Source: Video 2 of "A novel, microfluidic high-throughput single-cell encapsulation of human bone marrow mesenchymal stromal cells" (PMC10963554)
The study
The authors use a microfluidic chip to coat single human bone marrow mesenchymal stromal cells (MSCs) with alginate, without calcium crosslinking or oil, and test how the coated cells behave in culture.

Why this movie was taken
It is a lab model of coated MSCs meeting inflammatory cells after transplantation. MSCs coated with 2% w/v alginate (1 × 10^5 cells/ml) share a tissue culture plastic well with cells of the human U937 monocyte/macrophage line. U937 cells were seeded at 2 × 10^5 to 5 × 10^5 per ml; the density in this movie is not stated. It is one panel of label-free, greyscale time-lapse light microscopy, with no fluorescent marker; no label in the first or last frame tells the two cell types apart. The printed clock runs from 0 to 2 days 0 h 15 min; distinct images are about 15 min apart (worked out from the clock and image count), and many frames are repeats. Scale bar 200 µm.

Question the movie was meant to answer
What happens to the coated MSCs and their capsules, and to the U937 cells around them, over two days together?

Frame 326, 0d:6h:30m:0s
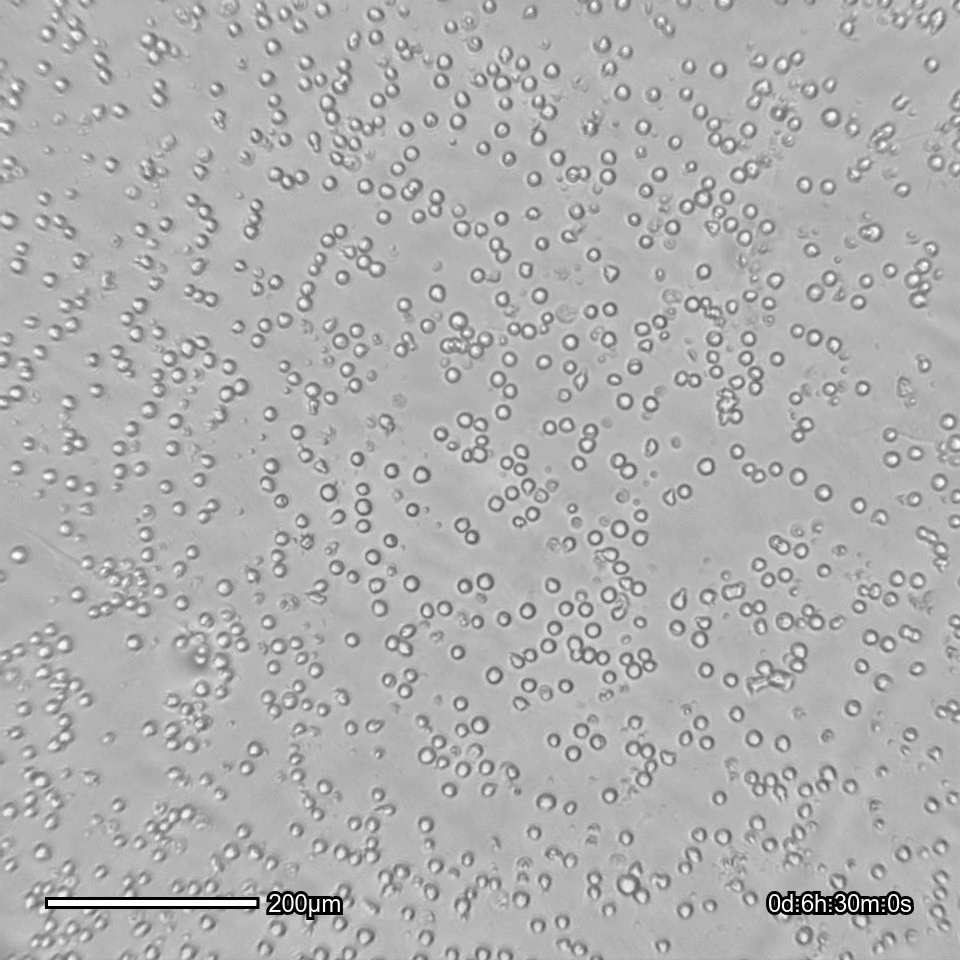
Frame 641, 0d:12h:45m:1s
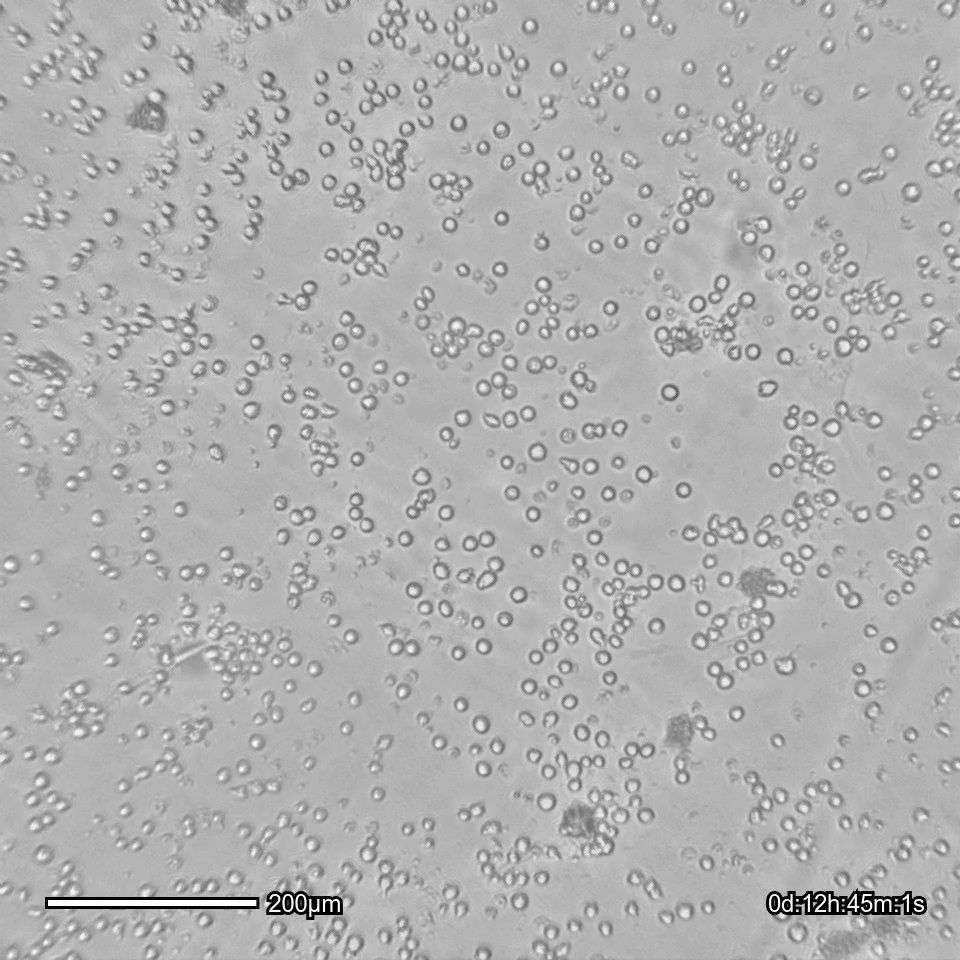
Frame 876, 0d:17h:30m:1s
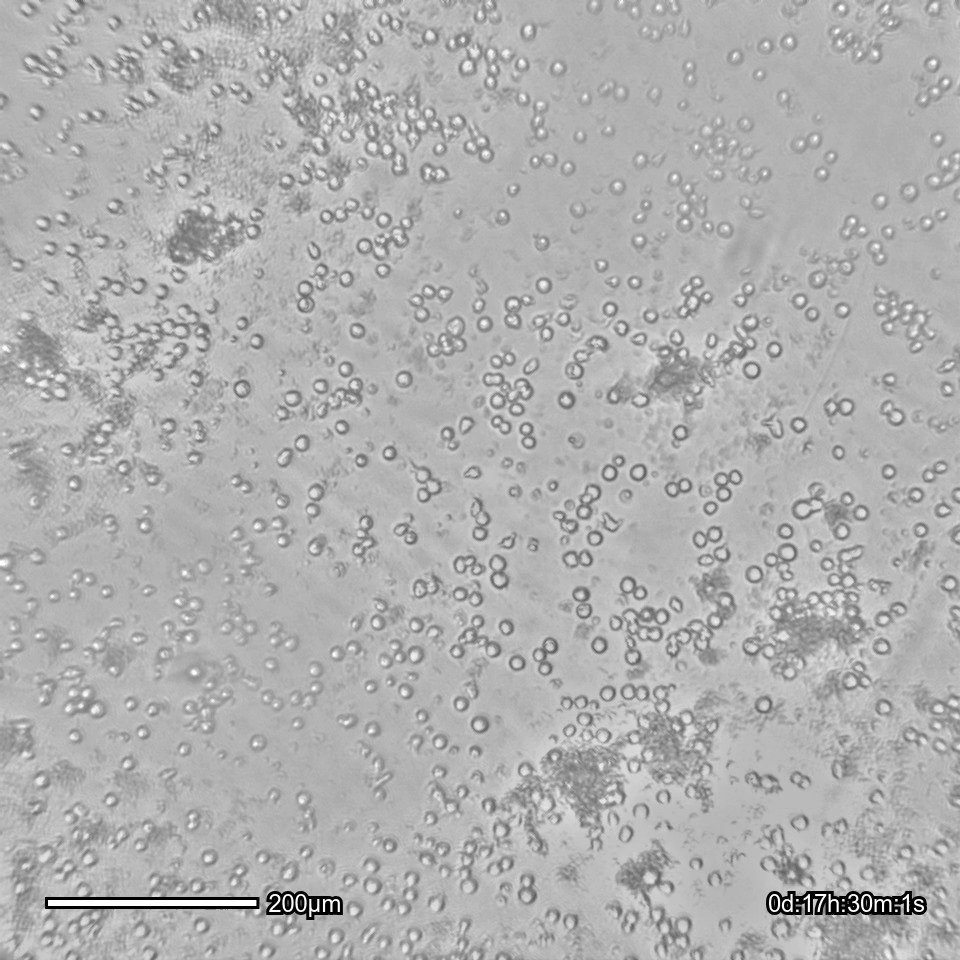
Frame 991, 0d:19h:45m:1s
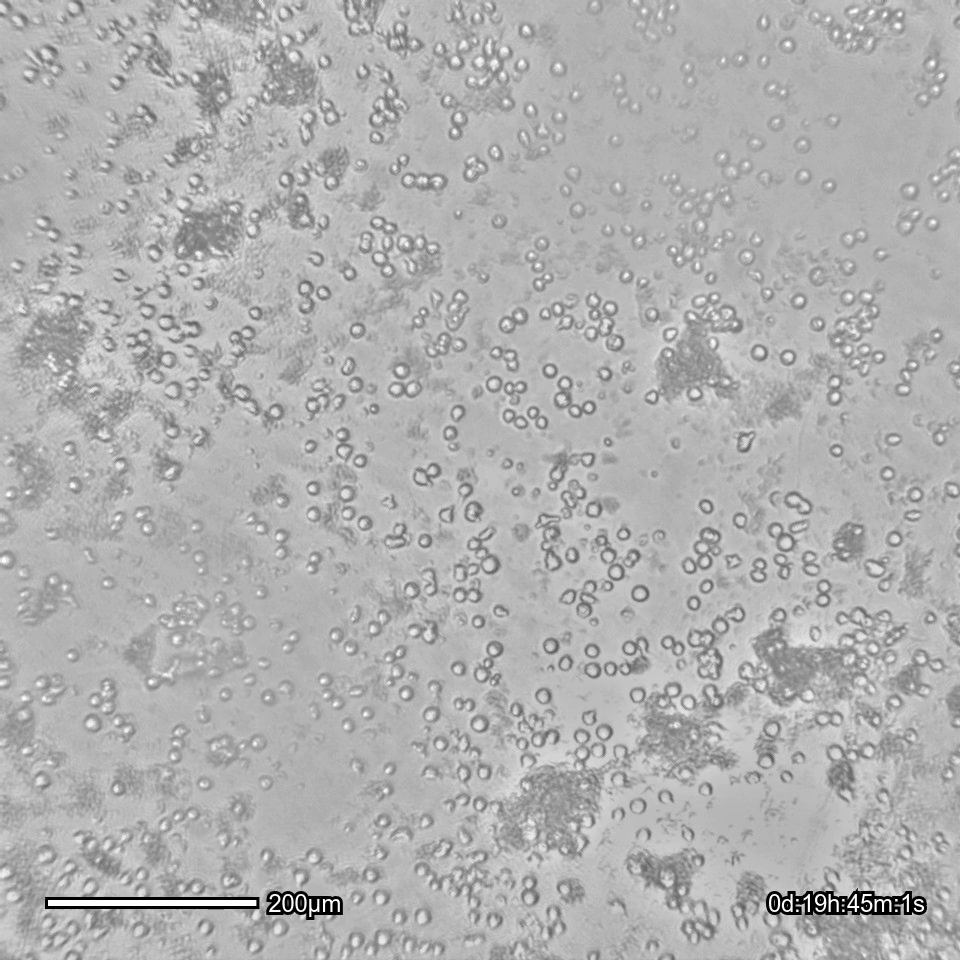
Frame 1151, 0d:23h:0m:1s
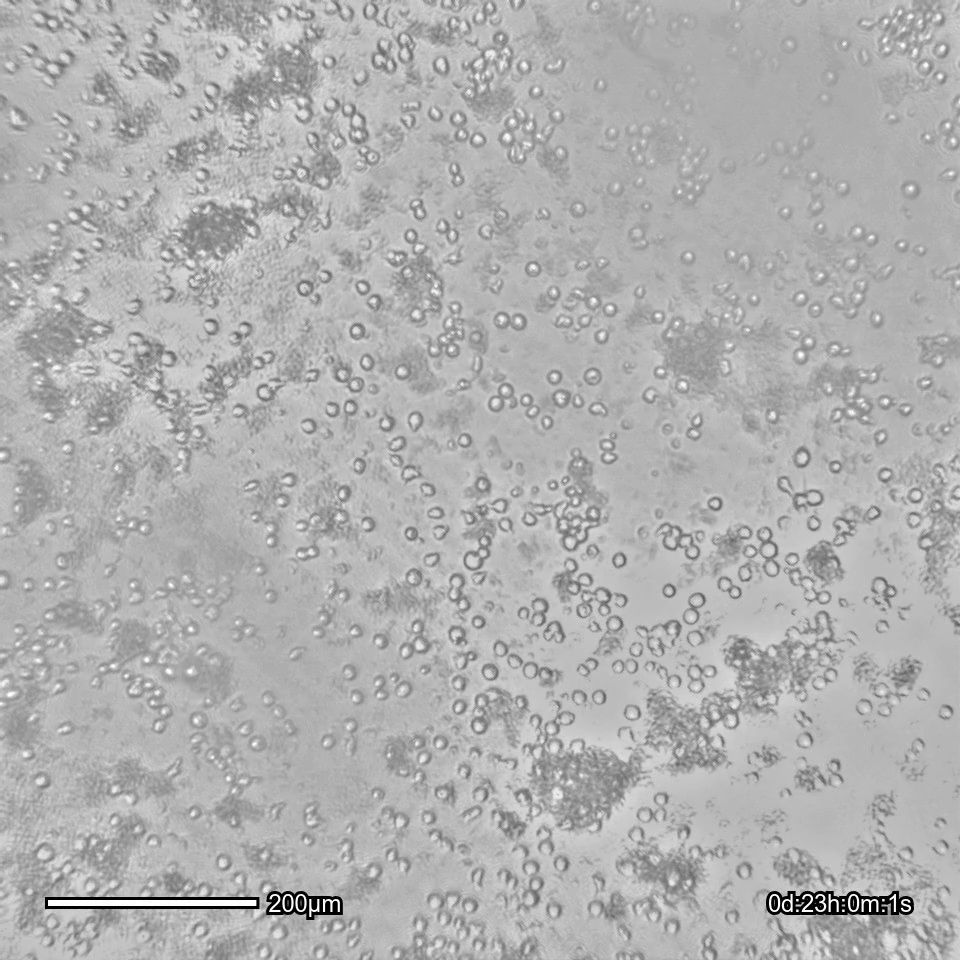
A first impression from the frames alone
Widely separated grainy bodies enlarge in parallel, as microcolonies would. Seen: compact bodies appear from about 10 h and enlarge together. The notes measured four, up to about 700 µm apart, each doubling to tripling in area within two hours, whether or not cells surrounded them. Fine short grains later spread over the plastic. Established: microbial colonies grow by division and collision. Inference: contamination is the leading explanation and would confound the immune-coculture reading. Debris bound by alginate or DNA remains possible, because neither division nor identity is resolved.

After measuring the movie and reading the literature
Probable bacterial growth in a macrophage co-culture movie
From about 9-10 hours, grainy clumps made of tiny rod-like specks enlarge in several places at once and then fray over the dish, which looks like microbial contamination although no test of identity exists and the paper describes the dark expanding areas as multiplying macrophages.

What cannot be said comes first. Nothing in this movie identifies an organism, no single division is resolved, and the growth-curve test is mixed. Three of four traced bodies share an area doubling time of 1.6-1.7 h and the fourth does not. Only one of four is clearly better described by an exponential than by a straight line, two are clearly worse, and constant radial speed beats the exponential in all four.

The observation itself is real. From about 9-10 h, six compact grainy bodies appear, the outermost about 700 µm apart. All six enlarge by eye, and the four that could be traced gained 2.2- to 3.9-fold in area per two hours, at every threshold tried. Drift and repeated frames do not explain this.

The bodies look built of short rods or commas, far smaller than the round U937 cells. Free specks measure about 6-9 by 3-5 µm with blur. The clearest case is B: it starts as a few specks and grows over sixfold with no round cell detected inside it in 18 of 18 frames. Two others, A and R, instead take shape among gathered cells. From about 13.5 h the bodies fray and specks spread.

I judge microbial contamination, probably bacterial, the best explanation at about 78%. Debris bound by alginate or DNA is the main rival at about 14%: round cells fall in number from the start, some bodies lie among cells, and one later patch grew by arrival while another barely grew. Against debris, free dark cover stays flat through 11 h while B grows.

The paper describes the same expanding dark areas as rapidly proliferating macrophages and labels Fig. 6 so. A doubling time near 1.6 h is too short for a human cell line (established knowledge), and detected round cells fall from 860 to 657 between 2 and 14 h. Cells do also cluster, so their reading is not wrong for everything. The other field in Fig. 6 shows clumps only from 24 h. Video 1, without stated U937 cells, has two dark patches but none that enlarge; one movie is too little to place a source.

Bacteria passing for debris and then carpeting a dish are known from hybridoma culture (PMC7603027). What is left as new is only this instance and its labelling. It matters because it may confound the claimed capsule protection. Gram stain, culture and 16S sequencing of retained medium, alginate and cell stocks would settle it.

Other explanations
1) Debris from dying cells, held by alginate or released DNA, about 0.14: for - round cells fall from the start, A and R form among cells, area gain in UL and LE is closer to linear, one patch grew by arrival; against - free dark cover over the field is flat at 0.058-0.062 from 0.75 to 11 h while B grows, no inward stream is seen, and bodies later fray into similar rods. Supply by particles arriving between 15 min images is not excluded.
2) Proliferating or clustering U937 cells (the paper's reading) as the substance of the grainy bodies, about 0.05: for - cells do gather round A, R and later most bodies, and real cell clusters exist besides the grains; against - no round cell inside B in 18 of 18 frames, specks much smaller than cells, and 1.6 h is too fast for a human cell line (established knowledge). Falling counts argue against rapid proliferation in this field, though late counts are hidden.
3) Precipitate of alginate or salts, about 0.02: would not be expected to fray into rods.
4) Imaging artefact, about 0.01: small drift and sharp neighbours.
Within contamination, yeast or fungus is not separated with certainty from bacteria; no hyphae or obvious budding seen.

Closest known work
PMC7603027 (opened), the nearest: Ralstonia insidiosa in hybridoma cultures. Same: small specks around suspended cells, attached forms and a biofilm over the plate, easily taken for debris. Differs: identity proved by passage, electron microscopy and 16S sequencing; no time course of single bodies. Left as new here: only that this published co-culture movie shows several such bodies enlarging over hours, described by the authors as macrophages. PMC5383330 (opened): Neisseria microcolonies dispersing in response to host-cell lactate; same - compact colonies that break up; differs - known species, deliberate culture, faster. PMC6901392 and PMC12736212 (not opened, abstracts only): alginate capsule immunity and microbial contaminants confounding immune tests. One search found no comment or correction on the source paper.

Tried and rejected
First dark-area segmentation outlined round cells and was discarded. Automatic traces failed for A before frame 691 and for R, so both are by eye only. My earlier statement that linear and exponential fits are equal was too simple: they differ by body. Field texture rises from 1.7 to 3.2 here and is nearly flat in Video 1, but many cells raise the baseline, so it is a trend only. Falling cell counts were rejected as evidence that the grains harm cells, since the fall starts before the bodies. My earlier statement that Video 1 is free of grainy patches was narrowed after finding two that do not enlarge. The smooth grey area was not used: a similar one appears in Video 1.

